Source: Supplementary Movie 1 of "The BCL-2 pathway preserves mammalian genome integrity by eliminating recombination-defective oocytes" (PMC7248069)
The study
The authors use mutant mice to ask how oocytes with unrepaired meiotic DNA breaks are dealt with. Dmc1 is needed for meiotic recombination; Puma and Noxa are pro-apoptotic genes. They also examine the later development of oocytes from females lacking all three genes.

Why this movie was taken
To follow chromosomes and microtubules in live oocytes during meiotic maturation in culture. Germinal vesicle-stage oocytes from 8–10-week-old females were injected with mRNA, kept in prophase arrest by dbcAMP, then released and imaged by confocal microscopy. Green: MAP4-mEGFP, microtubules. Magenta: H2B-mRFP, chromosomes. Three panels, one oocyte each: left, control (probably Dmc1+/− Puma+/− Noxa+/−; the label says only "control"); middle and right, Dmc1−/− Puma−/− Noxa−/−. Optical sections were 3 µm apart, probably shown as projections. One frame every 10 min; printed clock 00:00 to 19:30 h. The scale bar has no printed length; it is probably 10 µm, as in the matching figure.

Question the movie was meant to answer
How do the chromosomes and spindle behave over time in control and triple-mutant oocytes, and do the oocytes divide?

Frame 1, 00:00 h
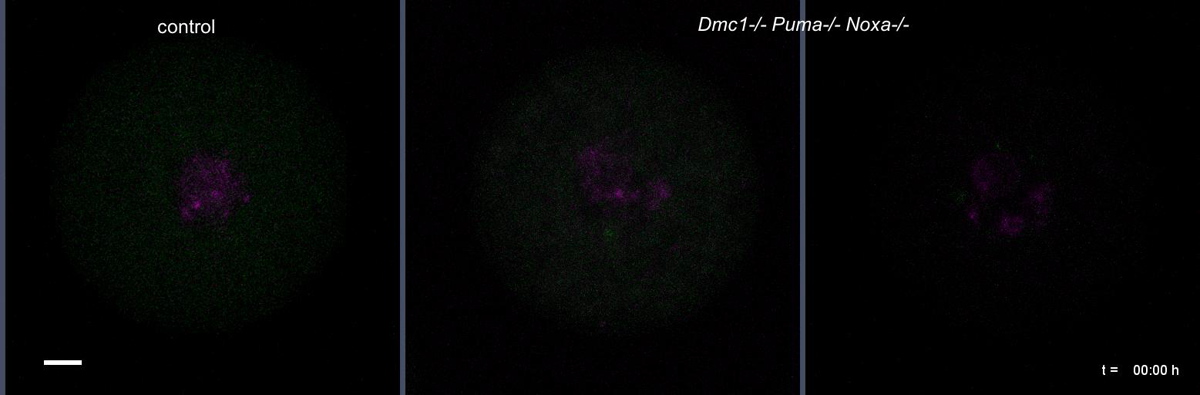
Each panel follows one fully grown mouse oocyte that has been held in meiotic prophase and is now being released. High cAMP normally keeps Cdk1 inactive. Once dbcAMP is washed out, Cdk1 activation breaks down the germinal vesicle, chromosomes condense, and many acentriolar microtubule-organizing centres build a spindle. In normal oocytes, chiasmata hold homologues together as bivalents, so the spindle can pull them under tension, satisfy the checkpoint and divide asymmetrically, giving a polar body. Without Dmc1, breaks are not repaired by recombination, so crossovers should fail and homologues should enter as univalents; losing Puma and Noxa lets such oocytes survive to be tested. The question is whether they can align chromosomes and divide.

All three oocytes are at the start, undivided and without a spindle. MAP4 is mostly diffuse in the cytoplasm, with only a few faint foci near chromatin in the mutants, possibly microtubule-organizing centres. In the control, H2B marks one rounded chromatin mass of nuclear size. In the mutants it lies in separate patches, one in the right-hand oocyte curving around a dark centre, perhaps a nucleolus. These patches could still share one nucleus; the envelope is unlabelled, and the weak signal does not show whether it is intact or resolve individual chromosomes.

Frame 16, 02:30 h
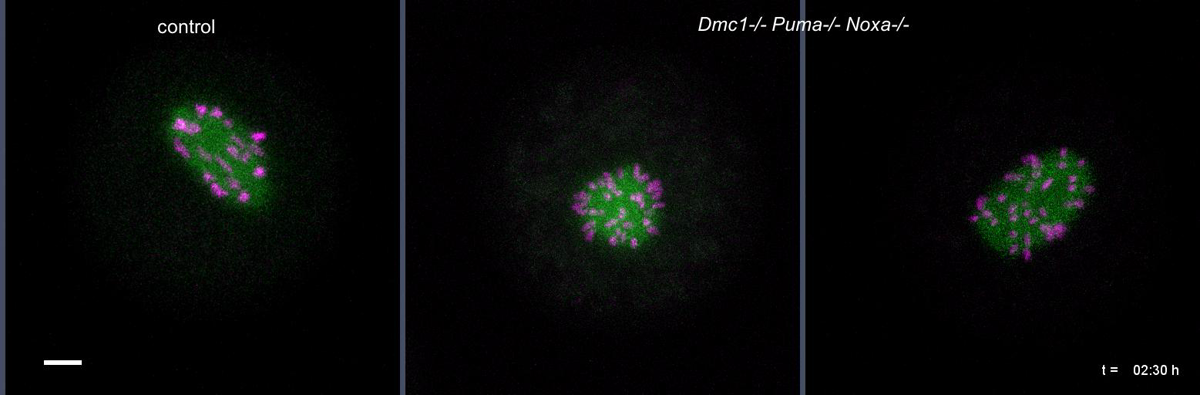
All three oocytes have resumed meiosis and built spindles, so this step does not require Dmc1. MAP4 foci, probably microtubule-organizing centres, ring all the chromatin patches in the right-hand mutant at 00:20, supporting a single nucleus there. By 00:40 microtubules fill that region, implying envelope breakdown, and the mass elongates by about 01:20. The control instead shows two bright foci far out in its cytoplasm from 00:10. By 00:40 foci sit against the chromatin, joined by a crescent of microtubules, so these centres were probably gathered in, as mouse spindles recruit some from the cytoplasm (PMC4501430). Its spindle elongates by about 02:00. The middle mutant grows from one focus into a ball that still looks round, either not yet bipolar or viewed end-on. One oocyte's lead may be ordinary variation.

The chromosomes now differ. The control carries fewer, larger bodies, some stretched along the spindle axis, as expected for bivalents under tension. Both mutants carry many smaller bodies, consistent with univalents (about 40 expected, against 20 bivalents), though overlap prevents a firm count. They are scattered over the spindle. No oocyte has a tight metaphase plate, so it is too early to call alignment failure.

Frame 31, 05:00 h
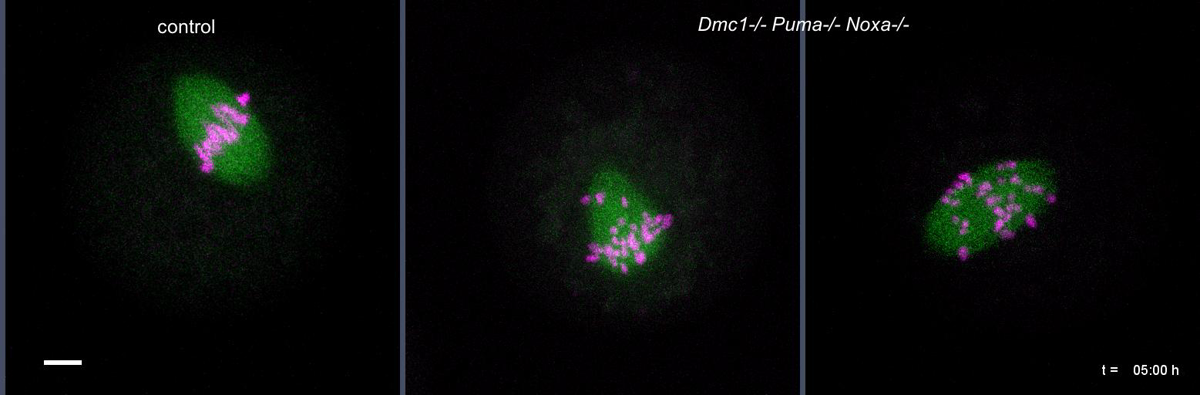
The control aligns its chromosomes, while neither mutant holds an alignment, although all three oocytes now have elongated spindles. In the control, bodies gather toward the spindle middle from about 03:20, form a loose plate by 04:10 and tighten it by 05:00, with one lagging at its edge. Many are stretched along the spindle axis, as expected if linked homologues are pulled toward opposite poles.

In the right-hand mutant, small bodies keep changing position without forming a plate. Several sit at or beyond one pole at 03:20–03:40, but that cluster is gone by 04:10, suggesting attachments that form and fail. Univalents lack a partner to pull against, so this probably reflects unstable attachment. Its spindle lengthens until about 03:40, then looks shorter, though tilt could contribute.

The middle mutant's ball elongates after 03:20, and at 03:40 most chromosomes lie in a broad belt across its middle. Univalents can thus be moved to the equator, as in the normal prometaphase belt (PMC12457643), but they do not stay: the belt breaks up by 04:10. By 05:00 most crowd toward one end, leaving a few behind on the tapering other half. Its spindle may be asymmetric or tilted. No oocyte has entered anaphase.

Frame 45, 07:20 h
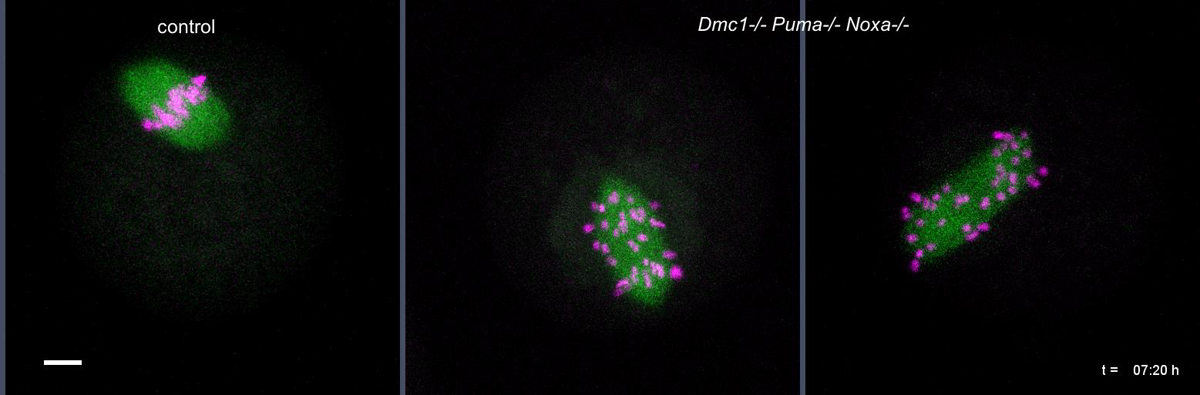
The control holds its metaphase plate while moving the whole spindle toward the nearest cortex, a step that in mouse oocytes is usually actin-driven and sets up a small polar body. The spindle turns as it travels and keeps roughly the same length. Its plate loosens and retightens, with a body lingering at each edge, so bivalents are probably still adjusting their attachments.

Both mutant spindles grow longer with no lasting plate. The middle oocyte's crowding toward one end was temporary: its chromosomes spread along the spindle by 05:50, gather mainly into two end groups at 06:30, then repopulate the middle by 07:20. This reversal argues against anaphase. In the right-hand oocyte, univalents crowd loosely around the middle of a short spindle at 05:10–05:40. From about 05:50 the spindle lengthens by roughly a third and narrows, and the crowd disperses, leaving chromosomes at and beyond both ends and others between. Linked bivalents probably help restrain outward spindle forces; mouse oocytes lacking Mlh1, also rich in univalents, form overlong spindles too. No oocyte has divided.

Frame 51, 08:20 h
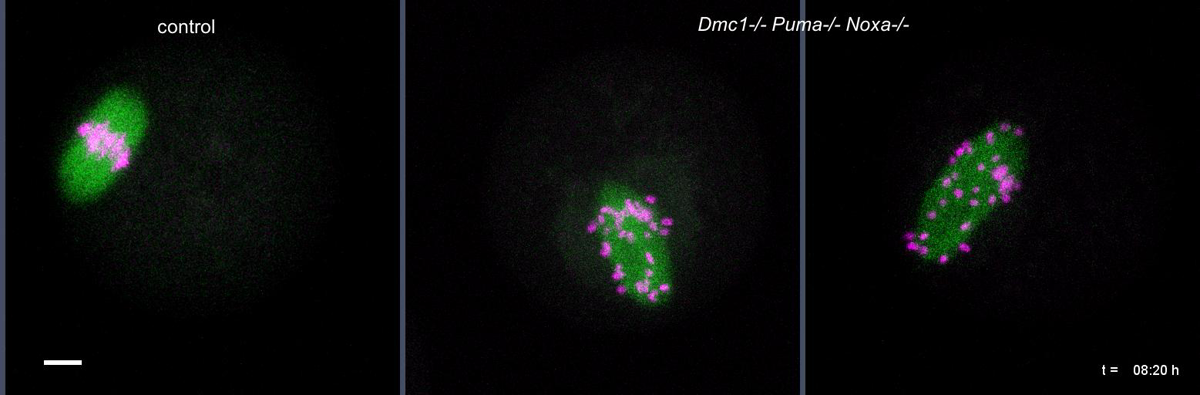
The control keeps its bivalents at metaphase while the spindle turns through roughly a right angle. It also shifts outward and around the oocyte, from pole-first and oblique at 07:20 to nearly parallel to the cortex at 08:20. Actin-driven forces probably act on it, though rotation of the whole oocyte could add to the shift. The plate stays compact throughout, so opposing pulls on linked homologues still balance. A parallel spindle would normally have to swing upright to put one chromosome set into a polar body.

The mutants still hold no plate. In the right-hand oocyte the spindle stretches and narrows until 07:50, with chromosomes mainly toward its ends. It then shortens and broadens, and chromosomes reoccupy the middle, some clustering along one side. This again looks like reversible movement of univalents, not anaphase, though tilt could exaggerate the length change. In the middle oocyte, chromosomes crowd toward the inner end by 08:20, leaving stragglers at the other. Elongation in the mutants is thus not steady, and no oocyte has divided.

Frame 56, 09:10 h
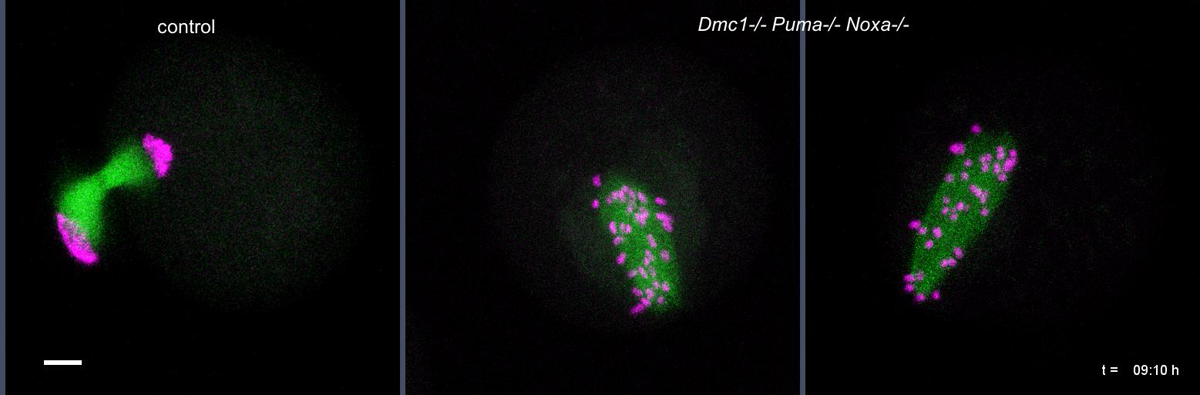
The control enters anaphase I and begins to form its polar body, while neither mutant divides. By 08:30 its plate has split into two sets, and by 08:40 each has reached a spindle end. This near-synchronous parting fits separase cleaving arm cohesin after checkpoint silencing, which frees homologues from chiasmata while sister chromatids stay paired. The spindle swings upright to the cortex as it elongates, pushing one set outward and leaving the other inside. From 08:50 its midzone pinches, narrowing to a thin neck by 09:10, as expected when an actomyosin furrow compresses the microtubules. The chromosome sets also compact. The neck still joins the two sides, so abscission is not shown.

In the right-hand mutant, univalents again collect toward both ends at 08:40–08:50, then refill the middle by 09:10, so this was not anaphase. In the middle mutant they stay spread along the spindle. Unstable attachments probably keep the checkpoint active and separase inhibited, though neither is measured here.

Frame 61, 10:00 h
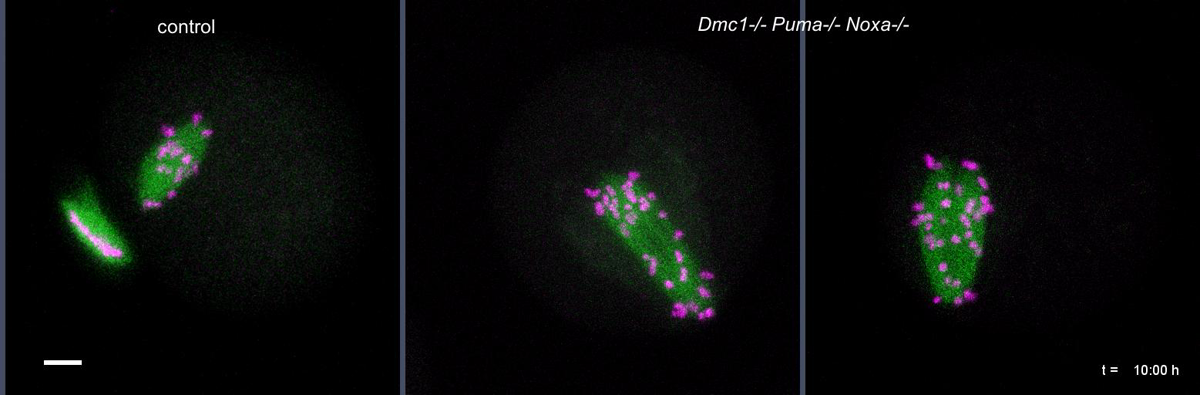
The control completes the microtubule side of its first division and goes straight into building a second spindle. Its midzone narrows to a thread by 09:30 and is gone by 09:50. This fits separation of the polar body, although membrane sealing is not labelled. The set kept in the oocyte loosens from a compact mass into separate bodies, MAP4 gathers around them as a ball at 09:50, and this elongates by 10:00 with chromosomes still scattered. No nucleus-like stage appears, as expected when Cdk1 activity rises again quickly and oocytes skip S phase. The bodies should now be paired sister chromatids, which can align in meiosis II. The polar body's set instead flattens into a band within its leftover microtubules.

Neither mutant divides. In the middle oocyte, the spindle shortens around 09:40, then stretches and narrows by 10:00 with most univalents toward its ends. Stragglers and the lack of midzone pinching again argue against anaphase. The right-hand spindle shortens and broadens after 09:40, its univalents still scattered.

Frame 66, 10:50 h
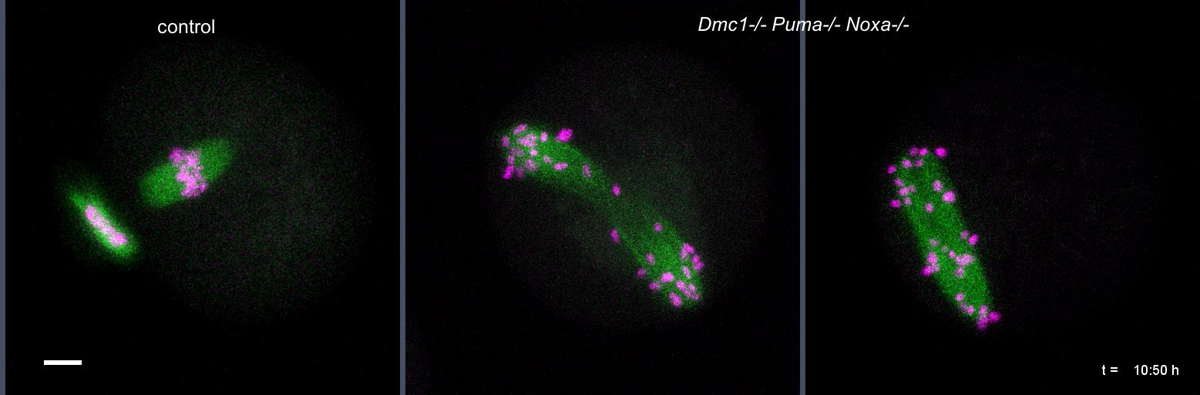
The control rebuilds a metaphase arrangement within an hour of dividing. Its scattered chromosomes gather at the middle of the second spindle from about 10:20 and form a loose plate by 10:50. These should be sister pairs, whose sister kinetochores can now be pulled to opposite poles, so they align without chiasmata. The polar body keeps a condensed chromosome band within its remnant microtubules.

The middle mutant's spindle lengthens roughly one and a half times by 10:40, nearly spanning the oocyte, so outward forces are probably poorly restrained. By 10:50 it bends and thins at its middle, perhaps because its poles press against the cortex. Univalents spread along it at 10:30–10:40, then collect mainly at both ends, leaving a few between. The thinning is new and could mark anaphase-like change, but no plate preceded it and earlier end-clustering reversed; no furrow is visible.

The right-hand spindle also lengthens and narrows, with univalents still scattered.

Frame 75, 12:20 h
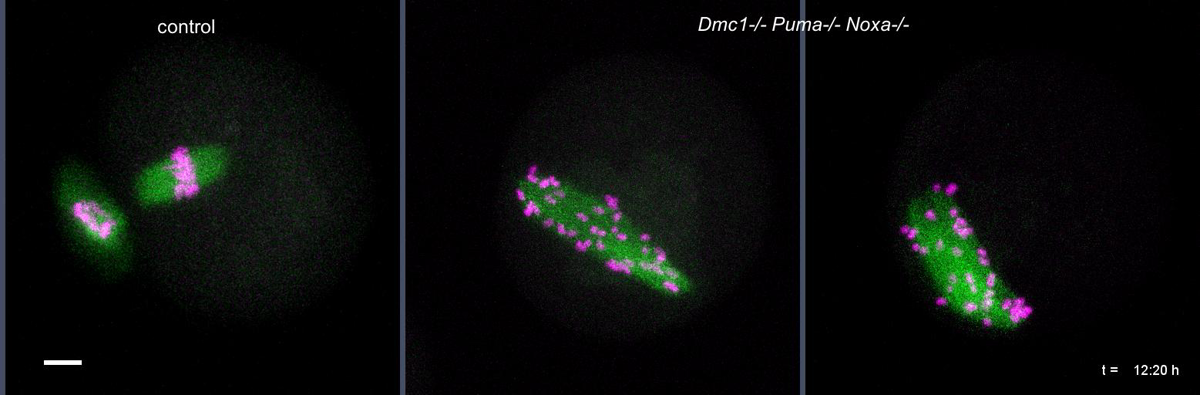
The control settles into metaphase II, while the middle mutant reverses the change that could have been anaphase. Its spindle is still bent and thin at 11:00, but by 11:20 it has straightened and shortened, its middle has thickened and univalents have refilled it. True anaphase does not normally rewind once separase has cut cohesin, so the thinning was probably mechanical strain on an overlong spindle. The spindle then lengthens again until 12:10, with univalents partly at both ends, before losing about a fifth of its length by 12:20 as they spread out. Individual chromosomes probably keep gaining and losing pole attachments.

The right-hand spindle curves and straightens by about 11:40, then bends again. At 12:00 univalents pack onto one pole, and by 12:10 that pole is drawn out on a thin microtubule stalk. By 12:20 the spindle has shortened by about a fifth and taken the stalk back in, with the cluster still at the pole and no plate.

The control's plate tightens by 11:50 and is compact at 12:20, at little-changed spindle length, so sister pairs seem balanced. Eggs normally wait here for fertilization, with Emi2 restraining APC/C. Its polar-body chromosomes change from a band to a rounder mass as the surrounding microtubules become more diffuse, though turning could contribute.

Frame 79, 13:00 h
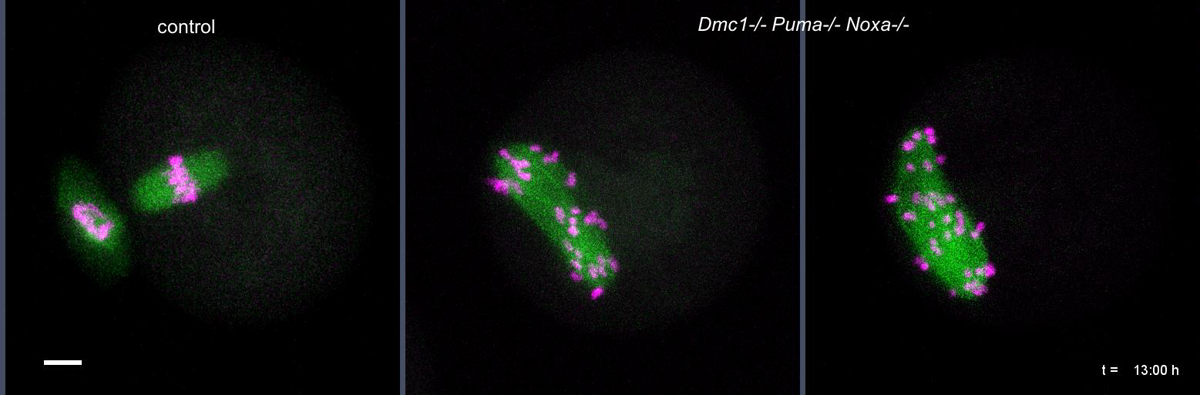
The mutant univalents keep redistributing without forming a complete plate, while the control stays in metaphase II with its spindle and plate essentially unchanged.

In the right-hand oocyte, the large pole cluster seen at 12:20 shrinks by 12:30 and has mostly dispersed by 12:40, as the spindle lengthens. Polar position is thus not a permanent trap. At 12:50 several univalents form a row across the spindle, off its middle, and part of it remains at 13:00. Some may have briefly attached their two sister kinetochores to opposite poles, as reported for univalents in other mouse oocytes, but overlap in projection could also produce a row. Many others stay scattered or at the ends.

In the middle oocyte, many univalents crowd near the spindle centre at 12:30, then spread out again by 12:40. By 13:00 they lie mainly in two groups with a gap between. The spindle has shortened slightly, not stretched, and no furrow appears, so this again resembles reversible regrouping more than anaphase.

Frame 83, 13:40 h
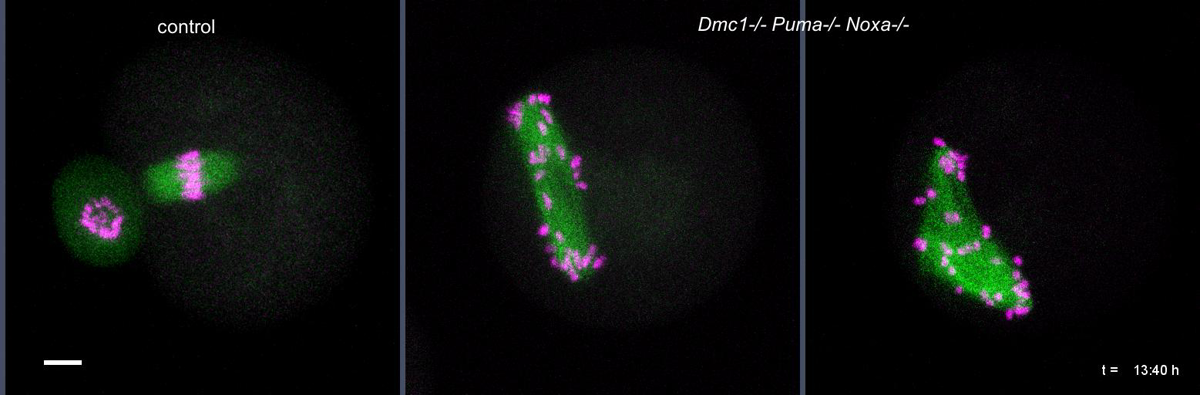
Neither mutant divides. Their univalents keep switching position, and the right-hand spindle now bends out of its bipolar shape. In that oocyte, the row of univalents seen at 13:00 is gone by 13:10. Univalents then collect at the inward-tapering pole by 13:30, and both ends carry clusters at 13:40. By then the spindle is kinked, with one thin arm, one broad arm and a bulge facing the nearest cortex. Buckling against the cortex could do this, as could a developing extra pole; microtubule polarity is not resolved.

In the middle oocyte, the gap at 13:00 fills by 13:10. A new gap opens at 13:30, then univalents reoccupy it as the spindle lengthens and narrows by 13:40, again arguing against anaphase.

The control holds a tight metaphase II plate. Its polar body abruptly rounds between 13:30 and 13:40, from an elongated to a nearly circular outline about one and a half times as large in area. MAP4 spreads through it and its chromosomes lie in a ring of separate bodies. The polar body is probably swelling and losing its organized microtubules, though a flattened body turning face-on could look similar.

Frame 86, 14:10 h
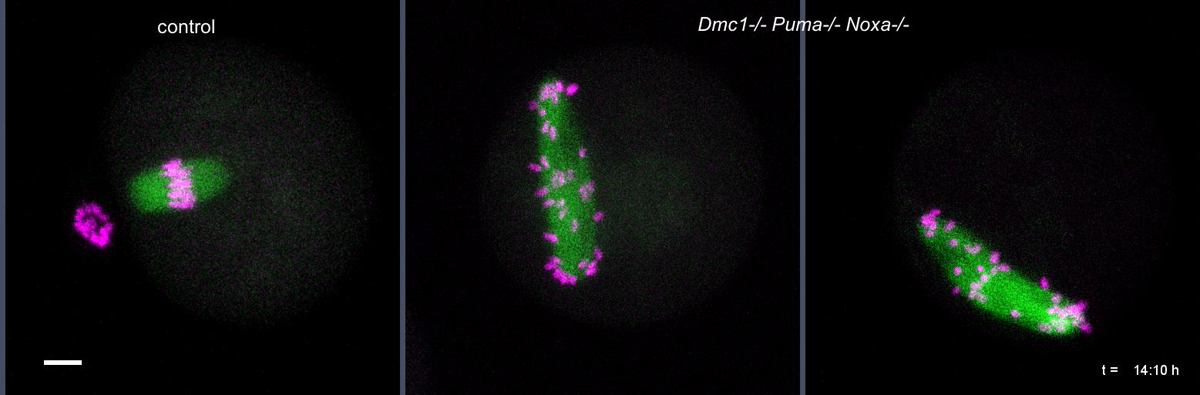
The control's first polar body probably bursts, while the oocyte beside it stays in metaphase II. Diffuse MAP4 fills the polar body at 13:40 but is gone by 13:50, leaving compact, still bright chromosomes. This fits membrane rupture following the swelling at 13:40: soluble MAP4 escapes, while H2B stays bound to DNA. The oocyte keeps its spindle, its plate and its own diffuse MAP4, suggesting that abscission had already sealed the two cells apart. First polar bodies commonly degenerate in mouse.

The right-hand mutant's spindle loses its bulge, becoming a smooth curve by 14:00 and nearly straight by 14:10. This favours temporary buckling over a lasting extra pole. Its univalents crowd one pole by 14:10, while several form another off-centre row across the spindle.

The middle spindle stays long, with univalents at both ends and throughout its middle. Neither mutant divides.

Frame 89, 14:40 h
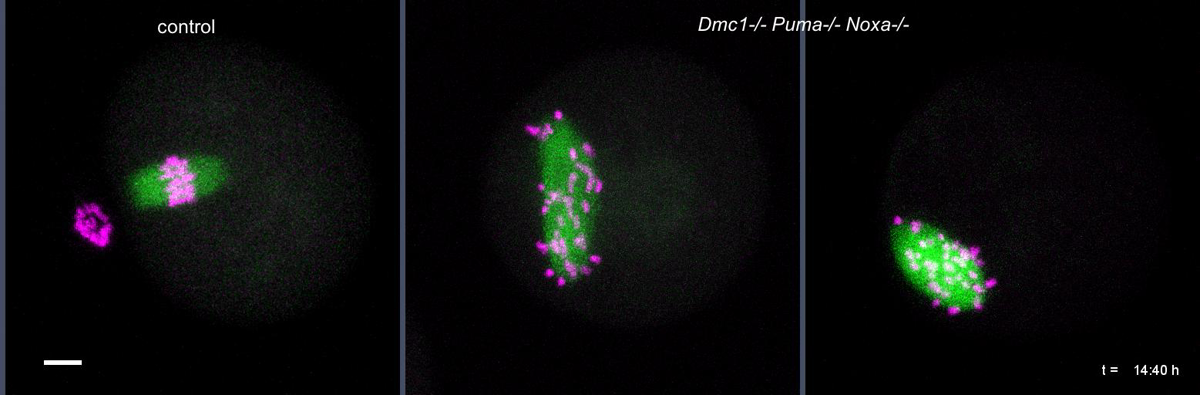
The right-hand mutant's spindle collapses lengthwise, and its univalents leave the poles as it does so. Both ends still carry clusters at 14:20, although the off-centre row has already broken up. By 14:30 the inner cluster has loosened along the tapering end, and by 14:40 the other has dispersed too. The spindle is then only about 60% of its 14:10 length and broader, with univalents scattered throughout. Its brighter MAP4 probably reflects denser packing of microtubules, though tilting toward the viewer would also shorten and brighten it.

The middle spindle shortens and broadens more modestly as its end clusters thin out. Both mutants thus repeat the earlier pairing of shortening with chromosomes returning inward. Perhaps outward sliding weakens while pole attachments release and chromokinesins push chromosome arms from the poles, but the movie cannot show which change drives the other. Neither divides.

The control stays in metaphase II, and the dead polar body's chromosomes barely change.

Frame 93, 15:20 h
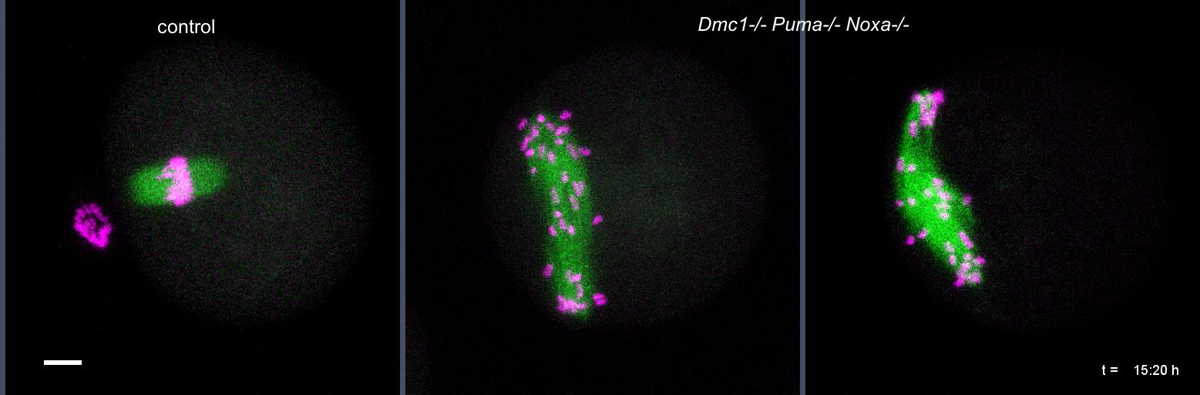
The right-hand mutant reverses its collapse, and its univalents return to the poles as its spindle lengthens. Most of the recovery takes 20 minutes: the spindle is clearly longer and narrower by 14:50, and by 15:00 about 1.8 times its 14:40 length. Groups of univalents are already at both ends at 14:50 and become tighter clusters by 15:10, but many remain between them. Tilting back into view could exaggerate the lengthening. It would not explain the changing shape, though: one arm tapers at 15:00, then the other thins and curves by 15:20, with the convex side against the nearest cortex and the whole spindle about a tenth shorter. Outward sliding, probably by kinesin-5, may be pushing an overlong spindle until it buckles there.

The middle spindle lengthens more slowly, by roughly a fifth, as univalents gather at both ends. Others persist along it and no furrow forms, so neither mutant shows anaphase. The control remains in metaphase II with a compact plate.

